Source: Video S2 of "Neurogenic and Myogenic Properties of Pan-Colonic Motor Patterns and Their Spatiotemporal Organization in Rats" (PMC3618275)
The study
The authors remove the whole colon from adult male Sprague-Dawley rats, flush it, keep it in an organ bath and film it from above. They map changes in colon width along its length over time, and use drugs to test how nerves and muscle contribute to its movements.

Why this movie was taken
It is part of the basic description of movements of the fluid-filled colon; no nerve-blocking drug is mentioned for it. The colon lies in warmed, gassed Krebs solution, filled with phosphate-buffered saline (PBS) at about 5 cm H2O starting pressure, with both ends tied to tubes (inflow proximal, outflow distal). It is an ordinary video, with no fluorescent marker: the colon is the pale horizontal tube on black. Single view, real time, no printed clock or scale bar; many frames are repeats. The section in the movie is 7.5 cm long; 1.5 cm at each end is out of view. The frames do not label which side is proximal, and it is not stated whether fluid was infused during this clip.

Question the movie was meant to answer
How does the width of the colon change along its length over time, where do any changes begin, and do they move along the colon?

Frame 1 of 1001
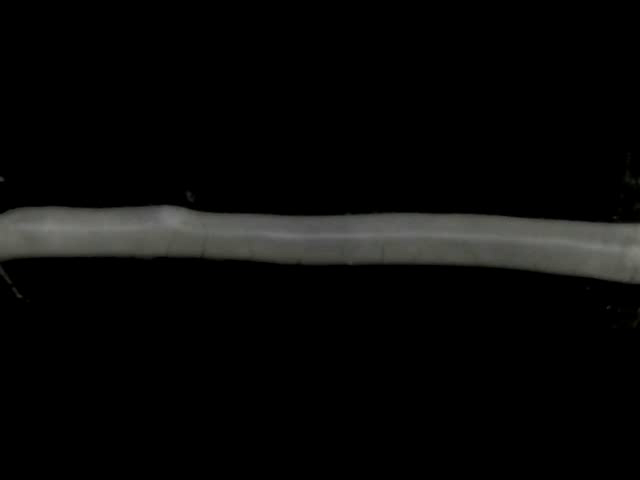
The isolated rat colon is a muscular tube that still carries its own control system. Its outer longitudinal muscle shortens it, and its inner circular muscle narrows the lumen. Between and within these layers lie enteric neurons, which sense stretch and drive or inhibit the muscle, and interstitial cells of Cajal, pacemaker cells that generate rhythmic depolarisations spreading through the electrically coupled muscle. In other work, distension excites circular muscle on the oral side and relaxes it on the anal side, pushing content along. In rat colon under tetrodotoxin, long-distance contractions are lost while shallow proximal ripples remain, so ripples need no nerves (PMC11101669). With the brain and spinal cord gone and no nerve blocker mentioned, both systems should be available here. Local narrowing will therefore report circular muscle contraction, and widening will report relaxation or filling by displaced fluid.

At this moment the circular muscle is holding no strong contraction anywhere in view: no ring closes the lumen of the fluid-filled tube. Its width is not quite even. It steps down by about a tenth just past a small hump, roughly a quarter of the way along from the narrower end, then flares at the other end to about a third wider than at the step. The PBS is probably providing a mild, steady stretch stimulus against low resting tone. A single frame cannot separate true quiescence from a pause between contractions, and without a marked proximal end, the direction of any wave will need indirect evidence.

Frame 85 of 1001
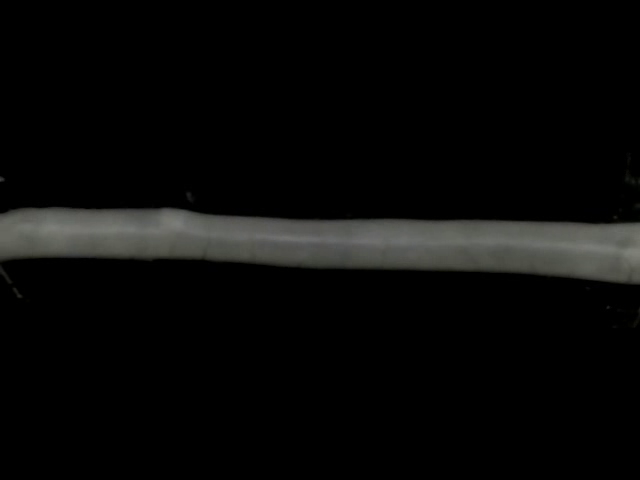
The colon stays in a low-activity state, and its circular muscle forms no strong contraction. The gut does straighten: the gentle arch in the half toward the wider end flattens and the wall shifts sideways, but its width there barely changes. Because both ends are tied, this would fit longitudinal muscle shortening slightly and taking up slack, since that layer can change the tube's length without closing the lumen. A small pressure change or passive settling in the bath could look the same, and length along the wall cannot be read directly here.

At the narrower end the circular muscle sends a weak ripple outward. A shallow dent in one wall, only a few percent of the gut's width, appears about 3 to 4 mm inside the view, slides toward the edge and is leaving by the current frame. It does not ring the tube, but it travels, so contraction is passing through successive muscle from a start inside the view toward the hidden end. Pacemaker cells could generate so weak a wave, and low-level nerve activity could too. The gut is therefore not wholly quiescent.

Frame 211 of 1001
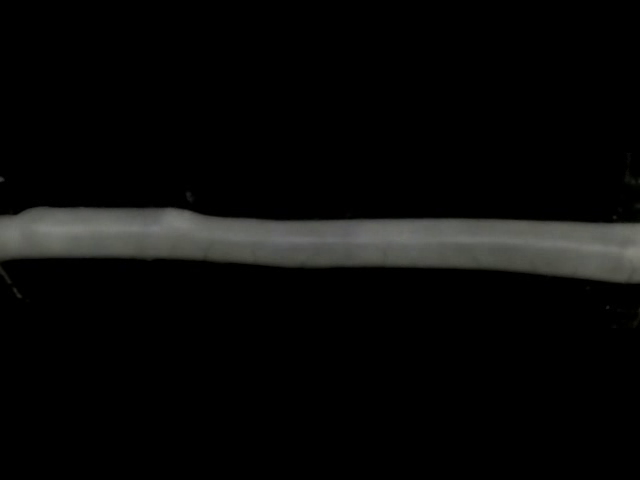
The narrower end keeps generating weak ripples, and its circular muscle then begins a firmer hold there. A second dent starts inside the view, slides outward to the edge along the same path as the first, and is followed by a third faint one. The spacing is similar each time, and the starting place lies inside the view, not in the hidden segment. A regular rhythm running outward fits pacemaker cells coupled to circular muscle, though rhythmic enteric drive could do the same and no blocker separates them. Late in the interval the edge narrows into a broad taper and then a sharper one-sided indentation, with the gut there losing about a tenth of its width. This last narrowing is broader than the ripples, so tone is probably rising.

Farther inward, the wall keeps its one-sided shoulder at the small hump, while the gut just beyond it stays mildly narrowed. The middle narrows by only a few percent while bending slightly, and its dark wall marks barely move lengthwise, giving no sign of much local longitudinal shortening. No ring closes the lumen, and no propulsive wave crosses the view.

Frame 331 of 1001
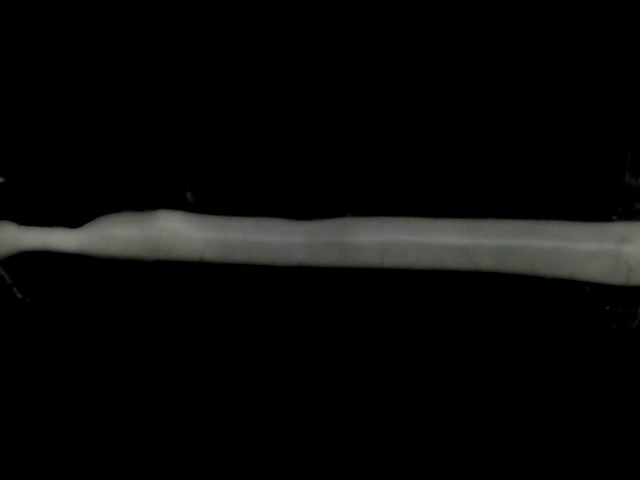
The colon's circular muscle has switched from weak local activity to a strong contraction that advances inward. The narrower end constricts to about half its former width, and the leading shoulder then moves toward the wider end at a fairly steady pace, opposite to the earlier outward ripples. The muscle behind it stays contracted, making a neck rather than a short ring, while the gut at the edge of the view stays somewhat wider. The neck's rear boundary hardly moves, so the contraction is still lengthening as more muscle is recruited.

Stretch-activated enteric neurons probably excite successive circular muscle, with pacemaker cells perhaps helping to time it; without a blocker, their shares cannot be separated. The lumen may be nearly shut, since outer width includes thickened wall. The gut just ahead does not bulge, but the far end widens slightly, consistent with displaced fluid being accommodated there. If this is propulsion in the usual anal direction, the narrower end is proximal, but retrograde spread remains possible.

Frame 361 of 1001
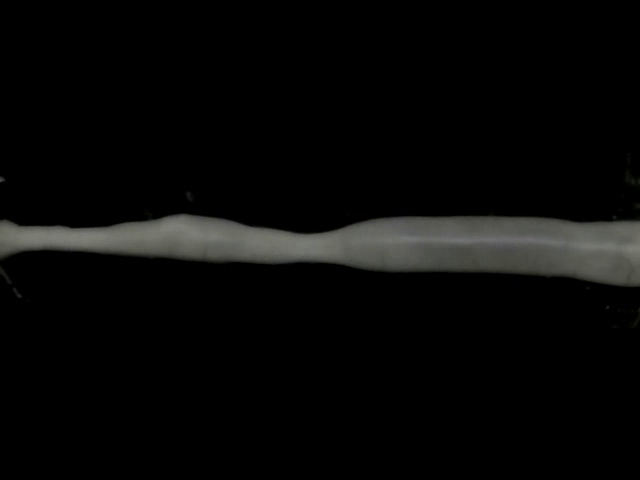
The colon's circular muscle has now formed a second strong contraction in the middle of the gut, ahead of the first. The mild mid-gut narrowing deepens there on both sides, slowly and then faster, until the tube has lost about a third of its width. Its narrowest point and a nearby wall notch barely shift, so this contraction starts in place. The first neck meanwhile lengthens inward, its front running two to three times faster than before and softening into a taper as it reaches the small hump. The gut just beyond narrows by only about a tenth, and the middle began to contract before that front arrived, so no continuous wave links the two.

The segment beyond the new constriction widens by just under a tenth, probably as fluid is squeezed toward the wider end; its stretch argues against passive collapse of the middle. That distension could excite enteric pathways to the muscle behind it, although widening and constriction develop together; pacemaker activity could also set the site. The previous note's picture of one advancing contraction is therefore incomplete: more than one site is active.

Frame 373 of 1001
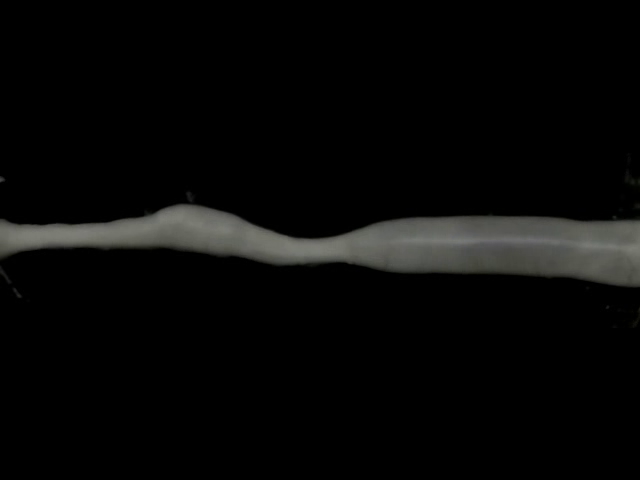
The circular muscle is tightening at both contraction sites, while the gut trapped between them bows sideways. The middle constriction narrows by roughly another seventh, and its shoulder on the wider side creeps toward the wide end. It is therefore probably recruiting neighbouring muscle, although its core stays in place. The first neck also narrows further and its front steepens again, but the segment between the two keeps nearly the same width, so they remain separate.

That segment swings to one side without swelling, gradually at first and then more clearly, giving the tube a shallow S shape. Circular contraction can lengthen the wall, and with both ends tied the extra length may buckle outward; uneven longitudinal muscle contraction could also bend it. Wall marks there move mostly sideways, with little lengthwise shift.

The wide segment expands by only another 2 to 3%, so displaced fluid may be leaving the view, or only a little is being moved. Propulsion is not yet demonstrated.

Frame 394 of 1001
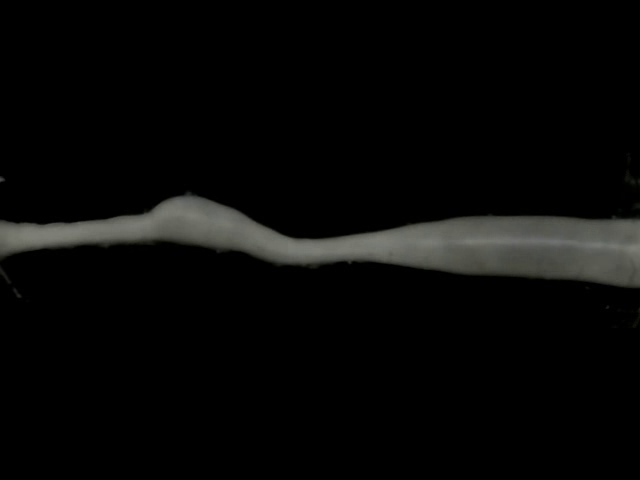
The middle contraction is now spreading: its front travels toward the wider end while the muscle behind stays contracted, so a short constriction becomes a long neck. Gut just ahead of the old shoulder loses about a third of its width, and the steep shoulder stretches into a long taper. Small wall marks beside it hardly shift lengthwise, so successive circular muscle is being recruited rather than contracted tissue sliding along. Ascending or descending enteric excitation could drive this, as could spread through coupled pacemaker cells and muscle; the gradual taper suggests force builds progressively.

The first neck's front stays nearly still at the hump, so the two contractions behave independently. Its muscle tightens a little more beside the trapped gut, which bows further sideways and swells by up to about 8% at its bulge. A little fluid is therefore probably being squeezed into this closed pocket. Most fluid cleared from the middle probably moves toward the wider end, which widens by about 5% while outflow is out of view. Both fronts have now advanced the same way, which favours, but does not prove, a proximal narrower end.

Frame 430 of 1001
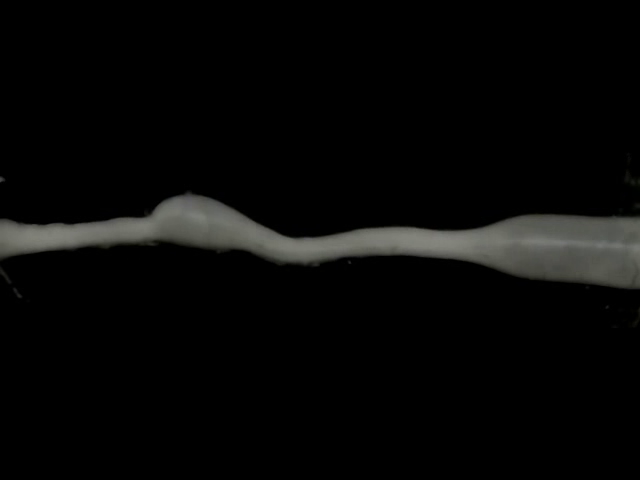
The circular muscle of the middle contraction keeps recruiting neighbours toward the wider end, turning its gradual front into a steep shoulder. The front advances fairly steadily by roughly an eighth of the visible length, close to 1 cm, and gut just ahead of the old neck loses nearly half its width. The muscle behind stays contracted and the rear boundary hardly moves, so this is still a lengthening neck rather than a short travelling ring. The steeper front suggests each new stretch of muscle now reaches near-full force over a shorter distance, as excitation from enteric neurons, coupled pacemaker cells and muscle, or both could produce.

The wide segment ahead expands by about a twentieth. Displaced fluid probably stretches it, with the rest leaving toward the hidden end; descending inhibition could help it yield, but filling alone would suffice. The first neck slackens slightly near the edge of view yet tightens beside the trapped segment. That segment swells by another twentieth or so at its bulge, so the two necks are closing fluid in rather than emptying this pocket, while the second contraction clears its own fluid forward.

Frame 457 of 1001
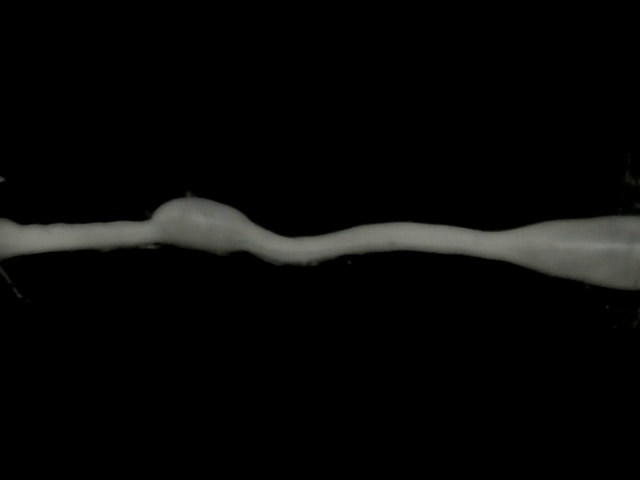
The middle contraction keeps travelling toward the wider end. Its circular muscle has now entered the formerly distended segment, narrowing gut just ahead of the old neck by over 40%, slowly at first and then faster farther ahead. The muscle behind stays contracted, so the neck lengthens again, but its steep shoulder becomes a long taper reaching close to the edge of view. The last note's steep front was therefore a passing phase; recruitment probably now reaches farther ahead while force builds gradually. Enteric excitation or spread through coupled pacemaker cells and muscle could both do this.

The remaining wide gut barely expands at the edge of view while the visible reservoir shrinks. The contraction is therefore probably driving fluid out of view, which strengthens the case for propulsion, although flow is not seen.

The trapped pocket keeps roughly its width, but its bow eases slightly and its side toward the second contraction becomes rounder, perhaps because fluid shifts within it. The first neck does not advance.

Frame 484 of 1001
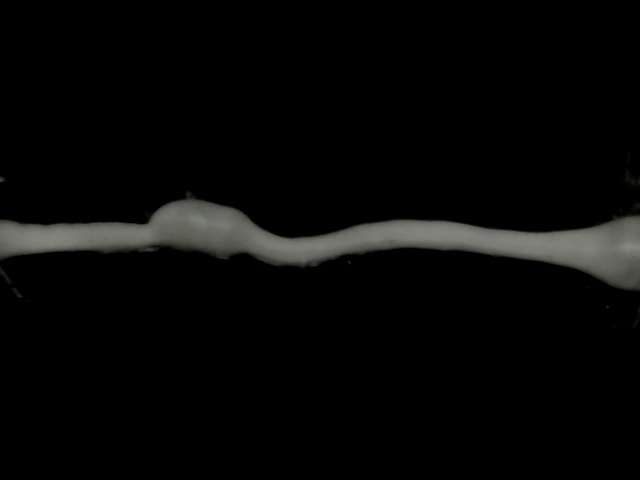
The middle contraction has now swept through nearly all of the visible wide segment, recruiting its circular muscle in sequence. Gut nearest the old neck narrows first and then levels off, while gut nearer the wide end holds its width at first and narrows later; the mid-taper loses over 40%. This staggered timing is strong evidence of a travelling front rather than simultaneous squeezing. The muscle behind stays contracted, so the neck now occupies about half the visible gut and probably limits backflow.

The taper again becomes a steep shoulder beside the edge of view. This alternation may reflect uneven recruitment, perhaps paced by interstitial cells, or greater resistance from the fluid-filled end. That end does not widen although the visible reservoir shrinks, so fluid is probably still leaving toward the hidden segment, through the outflow or into distensible gut there.

The first neck does not advance. The trapped pocket keeps its width as its bow eases slightly, so the second contraction is still not emptying it.

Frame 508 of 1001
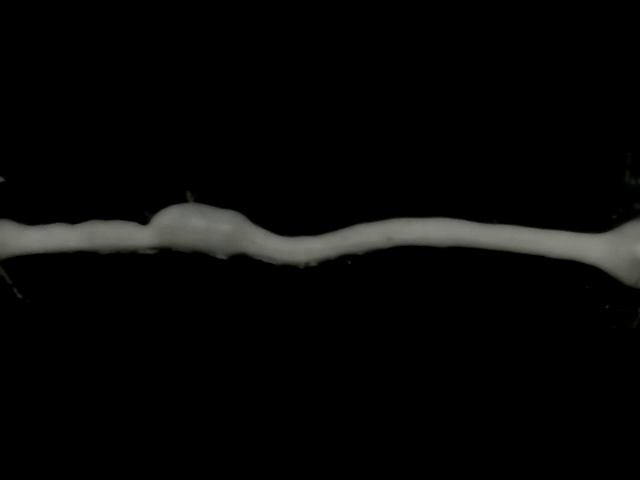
The middle contraction has almost completed its sweep, and its circular muscle is still being recruited in order toward the wide end. Gut at the old shoulder loses about a quarter of its width and then levels off, while gut farther along keeps narrowing throughout. The front has nearly reached the edge of view, and even the last visible distended segment shrinks by about a tenth. Fluid is therefore probably still passing into the hidden gut or the outflow. The muscle behind stays contracted, so the lumen refills nowhere along this neck.

The first neck changes character as its sustained contraction begins to relax unevenly. Its wall becomes scalloped: two shallow indentations appear, one on either side of a point about 6 to 7 mm inside the view, and they begin to part, with a shallow swelling between the inner one and the trapped pocket. Weak ripples starting from one site and spreading both ways would look like this, probably paced by interstitial cells, but the shift is still small. The pocket narrows by only a few percent as its bow eases. A little fluid may be leaking back into the slackening neck, but it could equally be a change of wall shape.

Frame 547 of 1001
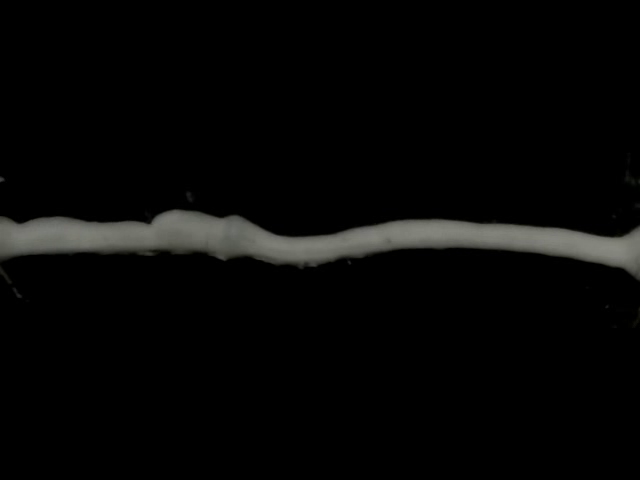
The second contraction is finishing its visible sweep: circular muscle at the wide end is still recruited in order, carrying the front almost out of view. The last visible distended gut loses about a third of its width, while the long neck behind stays contracted. Fluid is therefore probably still leaving toward the hidden end.

The trapped pocket now begins to lose volume, narrowing steadily by roughly 15%. An indentation deepens on its side toward the second neck, cutting off a small secondary bulge. Circular muscle there is probably starting a weak local contraction, though the wall could also be folding as the pocket empties. Meanwhile, the first neck widens by about a sixth near the edge of view. Because the second neck does not open, this favours the earlier suggestion that pocket fluid leaks back into the relaxing first neck.

The first neck's two indentations now clearly travel apart: one slides outward toward the edge of view, the other inward toward the pocket, while the wall between them swells. Circular muscle is therefore carrying a shallow ripple in both directions from one starting site inside the view. That is what a local pacemaker spreading through coupled muscle would produce, although enteric drive could also start it.

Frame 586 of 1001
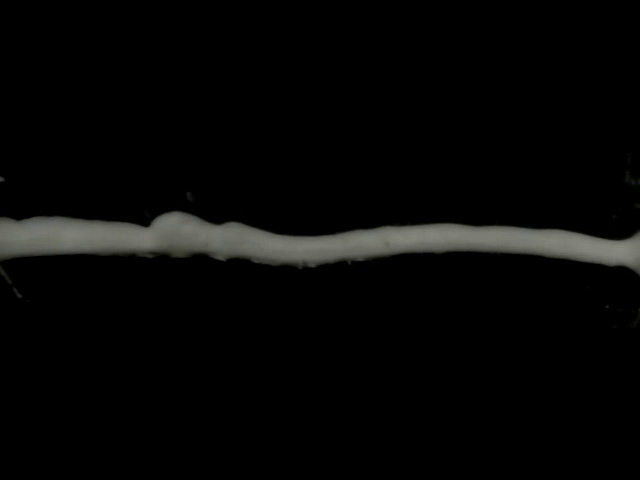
The circular muscle is now squeezing the trapped pocket from its side toward the second neck. The secondary bulge there shrinks steadily by about a seventh, and the gut between it and the main bulge narrows similarly, while the main bulge widens slightly. Contraction is therefore probably spreading a short way back from the second neck's formerly fixed rear boundary and shifting a little fluid into the main bulge, although passive recoil could look similar.

The first neck widens by about a tenth toward the edge of view and its scalloping smooths out, so its muscle is relaxing there. The shallow ripple finishes its run: its outward half reaches the edge, and its inward half reaches the pocket, where the neck narrows slightly into a taper, and goes no farther. Because this outlet is not opening, the refilling gut may also receive fluid from the hidden segment.

The second contraction is still moving at its leading end: the last gut in view loses another quarter of its width, so the front is passing out of sight while the muscle behind stays contracted, probably still limiting backflow. Its bow flattens, mostly early, at nearly constant width, perhaps through longitudinal shortening or easing of the bend between the tied ends.

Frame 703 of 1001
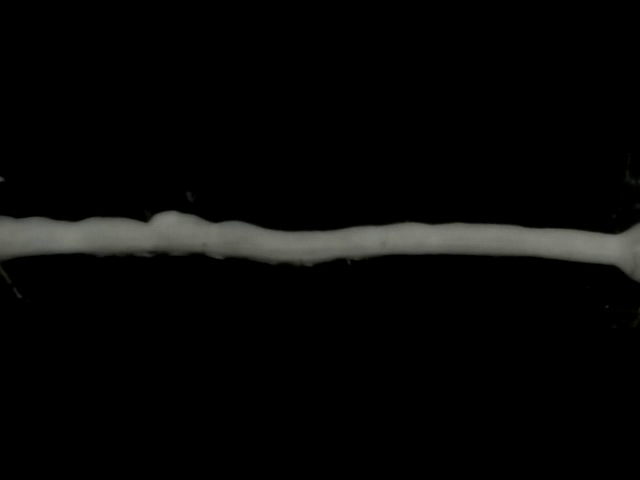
The second neck is starting to relax after its sweep: its circular muscle yields along most of its length, widening by roughly a tenth, mostly late in the interval. Before that, the gut at the edge of view narrows a little further, then reverses and distends by about half, and the neck's leading end reopens from the edge inward. The wave has therefore gone as far as this view can show, and fluid is probably pushing back from the hidden end against falling tone. Some of the displaced fluid may thus have been stored ahead, not lost. Fading excitatory drive could explain the relaxation, as could refilling under pressure.

The relaxing first neck generates another ripple from the same place, 6 to 7 mm inside the view. It again splits: one part runs outward to the edge, the other inward to the trapped pocket, where it fades, and a further one is forming at the start site as the interval ends. Repetition from one site, spreading both ways, fits pacing by interstitial cells, though enteric activity remains possible. The second neck shows at most a very faint dip edging back toward the pocket. These ripples barely change the pocket, so the short backward squeeze has not continued.

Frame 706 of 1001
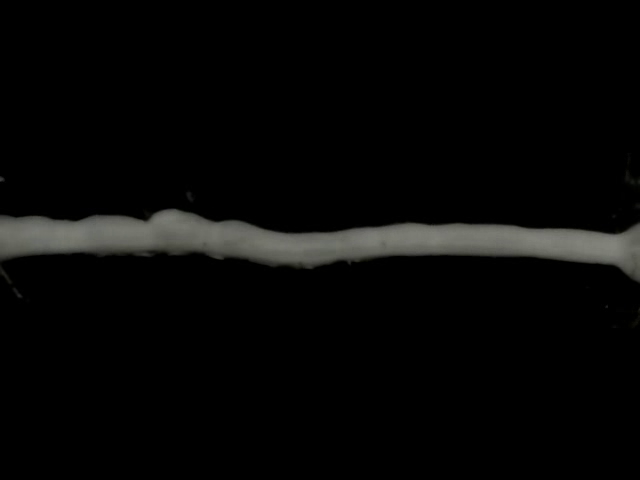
The relaxation that was building now speeds up, and even these three frames show it. The pocket, the first neck beside it and the rear of the second neck each widen by about 3 to 4%, while the front half of the second neck and the distended gut at the edge of view barely change. Widening begins on both sides of the pocket together, so circular muscle tone is probably falling over a long stretch at once instead of being released by a passing front; fluid entering under pressure would help. The gut at the rear of the second neck also sags very slightly sideways, probably as slack redistributes between the tied ends, although passive movement in the bath could look the same.

The first neck's shallow indentations persist with no measurable travel. This interval is too short to test whether the ripples are paced by interstitial cells, or whether the relaxation will continue.

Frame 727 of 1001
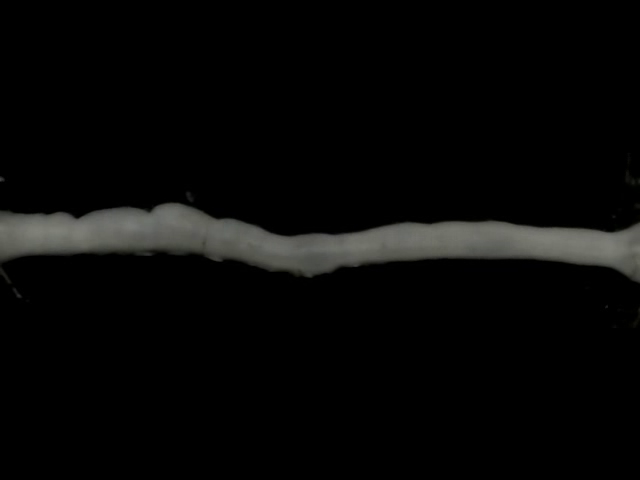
The colon's circular muscle is now relaxing along nearly the whole visible gut, so the tube is refilling rather than propelling. The second neck widens by roughly another 12%, including near its front, and the first neck's inner part and the trapped pocket widen by a similar amount, quickly at first and then more slowly. Most places begin to widen at nearly the same time, with no clear travelling front, although the contraction that made these necks advanced step by step. Excitatory drive is therefore probably withdrawn along the whole gut at once while fluid returns under pressure; inhibitory neurons could help. In a similar rat colon preparation, fluid flows back from the outflow container after a long-distance contraction (PMC11101669), which fits the distended far end hardly shrinking here.

In the first neck, two indentations part slightly: the inner one sharpens almost in place as the wall on both sides swells, while the outer one drifts about a millimetre toward the edge of view. That is another ripple beginning to split from the usual site, though local tone or a wall fold could hold the inner one. The sag at the second neck's rear deepens, but the gut there also widens, so filling now contributes alongside any shift of slack.

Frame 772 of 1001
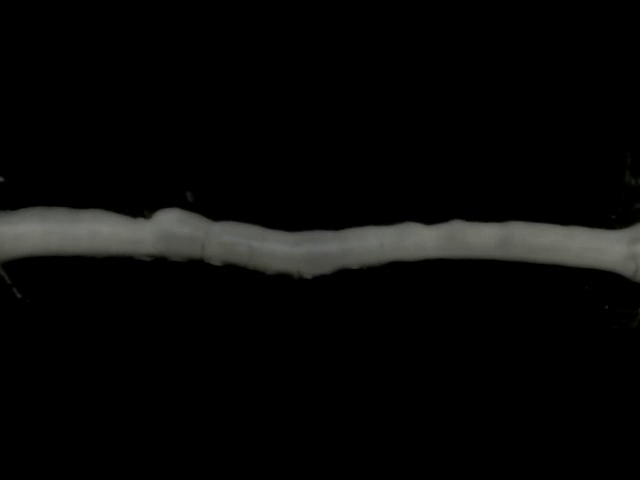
The first neck now carries a clear travelling ripple, a shallow band of circular contraction. The inner indentation, which had barely moved, breaks away and runs to the pocket's main bulge, covering nearly a tenth of the visible gut. Gut ahead of it narrows by about 15%, while gut behind refills by about a fifth or more. Its outer partner slips away toward the edge of view, so this ripple also spreads both ways. Wall tags beside the bulge hardly shift lengthwise, so contraction passes through successive muscle rather than carrying tissue along. Pacemaker activity in interstitial cells coupled to muscle fits such a weak, non-closing wave, though enteric drive remains possible. The inward part stops at the bulge, which keeps its width and so is not being emptied.

Elsewhere the circular muscle keeps relaxing: the second neck widens by roughly 15% at its rear and near its front, softening that shoulder as fluid probably returns. Its middle barely widens and becomes faintly scalloped. The deepest dip stays in place, suggesting residual local tone, while a fainter one beside it edges back toward the pocket, so weak ripples may occur here too.

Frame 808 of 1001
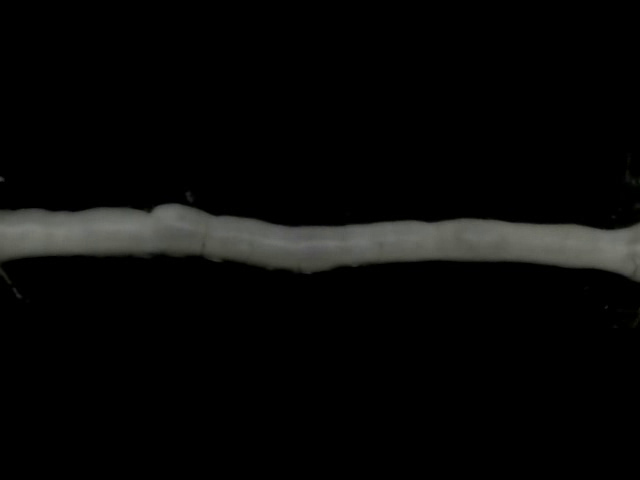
The ripple in the first neck dissipates at the pocket. Its circular muscle relaxes beside the main bulge, where the gut refills by roughly 10 to 15%, faster at first, leaving a small fixed notch in one wall. The bulge shifts sideways at nearly constant width, so the contraction neither enters nor empties it. Something there may stop the wave, such as distended wall, weaker coupling or refractory muscle.

Nearer the edge of view, the wall narrows slightly and a fainter indentation appears late, at the same site from which earlier ripples spread. It would be the next beat of that rhythm, but it is still too shallow to be sure.

The second neck's middle also gives way, widening by about a tenth. Its most obvious indentation becomes shallower in place, so that dip was probably residual local tone, while the fainter one beside it creeps a little farther toward the pocket, as a weak ripple would. The sag at its rear flattens at constant width, which suggests a shift of slack or longitudinal tone. The colon is still mainly refilling, with no new propulsive contraction.

